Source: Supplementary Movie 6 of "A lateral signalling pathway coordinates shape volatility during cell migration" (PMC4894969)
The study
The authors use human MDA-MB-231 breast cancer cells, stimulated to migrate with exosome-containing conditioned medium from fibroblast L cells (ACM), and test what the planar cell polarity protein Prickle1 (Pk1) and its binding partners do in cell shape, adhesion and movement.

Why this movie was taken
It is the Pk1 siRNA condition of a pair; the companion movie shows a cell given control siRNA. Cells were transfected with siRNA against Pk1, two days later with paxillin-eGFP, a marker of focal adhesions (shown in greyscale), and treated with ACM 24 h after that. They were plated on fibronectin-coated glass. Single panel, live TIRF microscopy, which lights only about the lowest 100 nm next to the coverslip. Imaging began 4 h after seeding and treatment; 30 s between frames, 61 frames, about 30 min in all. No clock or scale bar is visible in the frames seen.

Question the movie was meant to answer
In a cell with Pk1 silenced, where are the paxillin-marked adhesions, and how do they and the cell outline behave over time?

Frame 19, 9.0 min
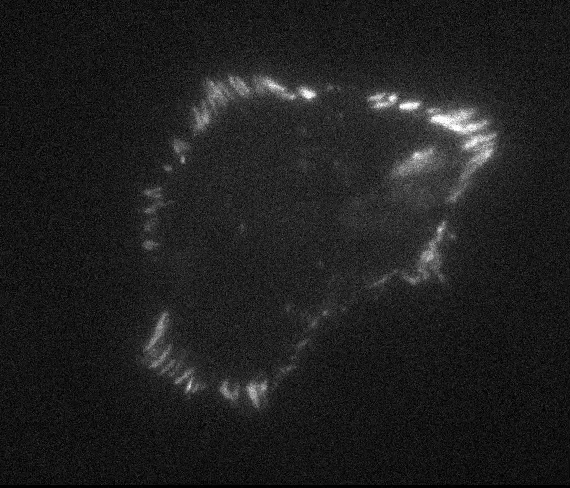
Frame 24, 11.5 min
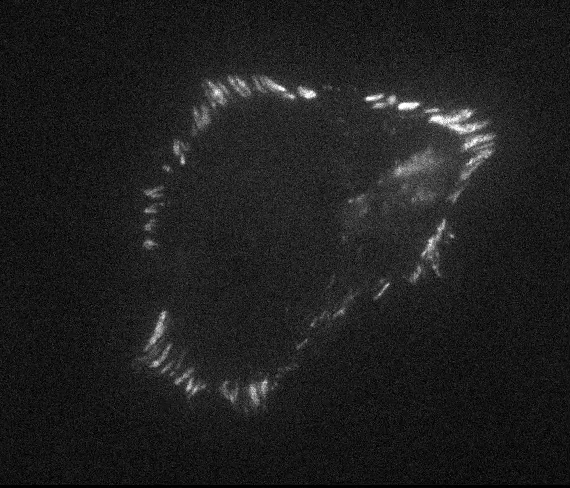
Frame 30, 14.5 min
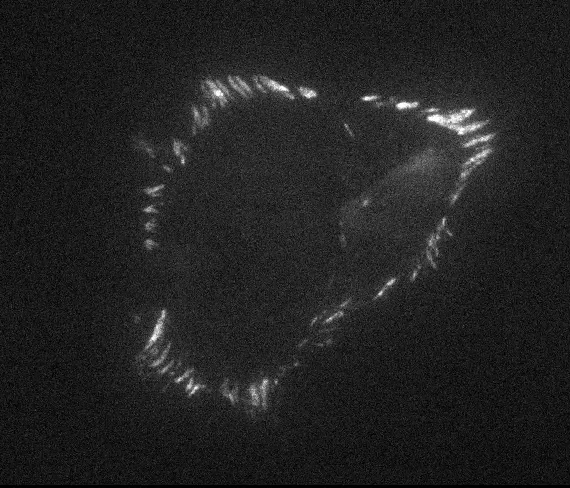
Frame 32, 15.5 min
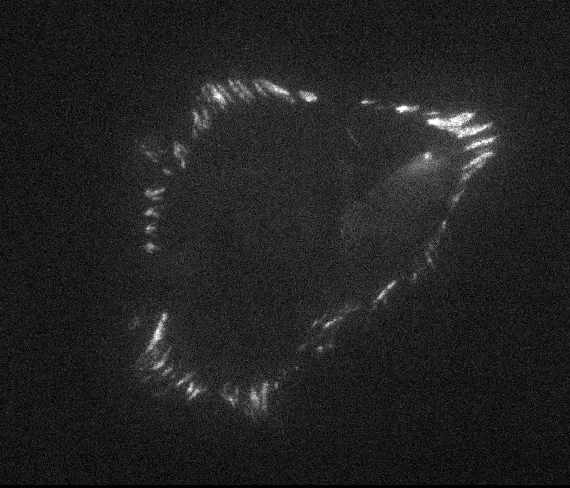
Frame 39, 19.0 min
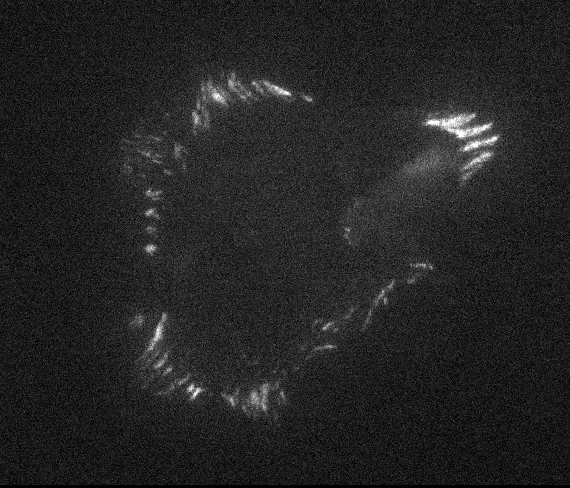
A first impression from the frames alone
Paxillin recruitment seems to travel inward from corner to cell interior, possibly twice. Seen: a compact focus near the tip peaks at 8.5 min. The signal then reaches inward at 9 min, a focus sits midway at 10-11 min, small spots appear at the inner end at 11.5-12.5 min, and one bright spot peaks there at 13.5 min. A tip focus returns at 15.5 min and an inner-end focus at 19.5-21 min, a similar delay, but no midway focus is visible in that second sequence. The notes treat these as separate brief assemblies. Inference: they may be one excitable event moving under the cell body, such as a ventral actin or integrin wave, or a moving zone of close membrane contact. Independent foci firing in this order by chance remain possible, since only one full sequence is seen.

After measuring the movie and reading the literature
Adhesion spots flicker under cell; travel unproven
In one cancer cell treated to silence Prickle1, short-lived spots of the adhesion protein paxillin repeatedly light up at a few fixed places under the cell body; in one of three rounds they fire in order from corner to interior, but no moving front joins the spots and the other two rounds do not show that order.

The claim that paxillin recruitment travels inward twice fails: of three rounds of flashes in this one cell, one shows inward order. The tests that would settle cause, paxillin with membrane, actin and nuclear markers at 2-5 s, cannot be run here.

Behind a pointed corner of this Prickle1-silenced cell, TIRF shows a diffuse elongated paxillin haze with a sharp upper border, perhaps thick cell body or nucleus pressing towards the glass (inference). Along it, compact spots about a micrometre across appear and vanish within minutes, far above noise.

A kymograph shows that in the middle round onsets run from tip (frame 15) to midway (19), inner end (22) and rounded end (24), about 1.6 um/min between tip and inner peaks. But the spots sit at fixed places and the stretch between midway and inner end does not brighten. In the first round midway fires before the tip; in the last, midway is silent and the rounded end starts before the inner site. The inner focus itself creeps outward. The 'reach inward at 9 min' is a defocused frame.

The statistics disagree. Five sites give p=0.08 by level and 0.004 by onset, and eight paired bins 0.017 and below 0.001, but dropping one site gives 0.02 to 0.40, and the early and late frames alone show no inward order, with low power. Event shuffling finds equal inward and outward chains; cross-correlation finds no tip-to-inner coupling. The middle round is suggestive only.

I favour transient adhesions or adhesive patches recurring at preferred ventral sites (0.5). Similar flashes occur off the border, and the one control cell also loses and rebuilds under-body spots, so nothing here is tied to Prickle1. An adhesive actin wave (0.25) stays open: such waves carry paxillin at a similar speed, paxillin-containing rosettes are known in this cell line, and actin rings recur in one Prickle1-siRNA cell in an unknown plane. So does a membrane-height change (0.2): tip and inner haze run opposite in frames 10-33 (r=-0.60), though not over the whole movie (r=0.06).

The passages read, Figs 4 and 5 and Supplementary Fig. 4 do not report these spots; Fig. 5a shows the haze at three times. The result is an unreported but modest case of known ventral adhesion dynamics.

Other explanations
1. Excitable ventral actin/integrin wave, in the middle round only (1 of 3). Probability 0.25. For: ordered onsets; whole-movie p of 0.004 and 0.017/<0.001; apparent 1.6 um/min and minutes-long life resemble adhesive F-actin waves (1.61+/-1.06 um/min, 6.9+/-3.2 min), which carry paxillin; actin rings recur in a Pk1-siRNA cell. Against: no continuous front, fixed foci, inner focus moves outward, rounds 1 and 3 not ordered.
2. Membrane-height change: the underside rocks or touches down, bringing cytosolic paxillin into the evanescent field. Probability 0.2. For: foci sit on the edge of a diffuse haze; tip and inner haze run opposite in frames 10-33 (r=-0.60). Against: over the whole movie that correlation vanishes (r=0.06), tip and haze core rise together (r=0.48), and most foci are compact. No membrane marker, so not excluded.
3. Focus, illumination, drift or display artefact. Probability 0.03. It accounts for the frame-19 'reach inward'. The rim near the corner does covary with the tip in frames 10-33 (r=0.56), partly through frame 19, but the far upper-left rim falls slightly (22.7 to 20.2, frames 14-20) as tip haze rises from 60 to 106.
4. RhoA/myosin pulses briefly reinforcing adhesions near the nucleus. Probability 0.02 as a separate answer; it could also underlie the best explanation. For: RhoA-GTP is raised in Pk1-silenced cells (Fig. 4a); myosin pulses and paxillin adhesions occur under nuclei. Against: most pulses there were non-productive, without nascent adhesions. No myosin, actin or nuclear channel here: untested.

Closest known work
Nearest: PMC3206032 (opened), adhesive F-actin waves in U2OS cells on fibronectin by TIRF. Same: ventral, transient, minutes, paxillin-GFP, similar apparent speed. Differs: continuous kymograph tracks with actin and integrin markers at random ventral sites; here discrete fixed foci, one marker, one cell. Left as new: only that similar paxillin flashes recur at fixed places along a haze border in one Pk1-siRNA MDA-MB-231 cell.
PMC4370635 (opened): ventral actin rosettes in MDA-MB-231, expanding as waves, disassembling in minutes; paxillin is associated with them in ARF6-mutant cells. Same cell line; differs in ring shape and outward spread.
PMC7877910 (opened): myosin pulses and cortical stress fibres, mostly under the nucleus, with paxillin adhesions, in U2OS and MEF cells. Possibly the same location; no travelling order.
PMC3136503 (not opened; search abstract): TIRF tracking of paxillin adhesions, background only.

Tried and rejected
Wave line-fits by level and onset: depend on site choice; a synthetic wave was detected at p<=0.0005, so the test can find one. First eight-bin p=0.0 was anticonservative because neighbouring bins share foci; shifting bins in pairs still gave 0.017 and <0.001, and this is reported against my reading. Pairing may not fully remove the dependence, and the line was drawn by eye. Constant tip-to-inner lag (6 to 16, 18 to 29, 32 to 42): cross-correlation p=0.62, the frame-16 spot is weak and at 95 px, and with near-periodic sites an inward lag of about +10 is hard to tell from an outward lag of about +3. One unplanned pair of 12 tested, inner to lamella place B, gave p=0.03, as expected by chance. Moving continuous front rejected: no gap brightening. Pk1-specificity not claimed: the control cell also has two episodes of under-body spot turnover.

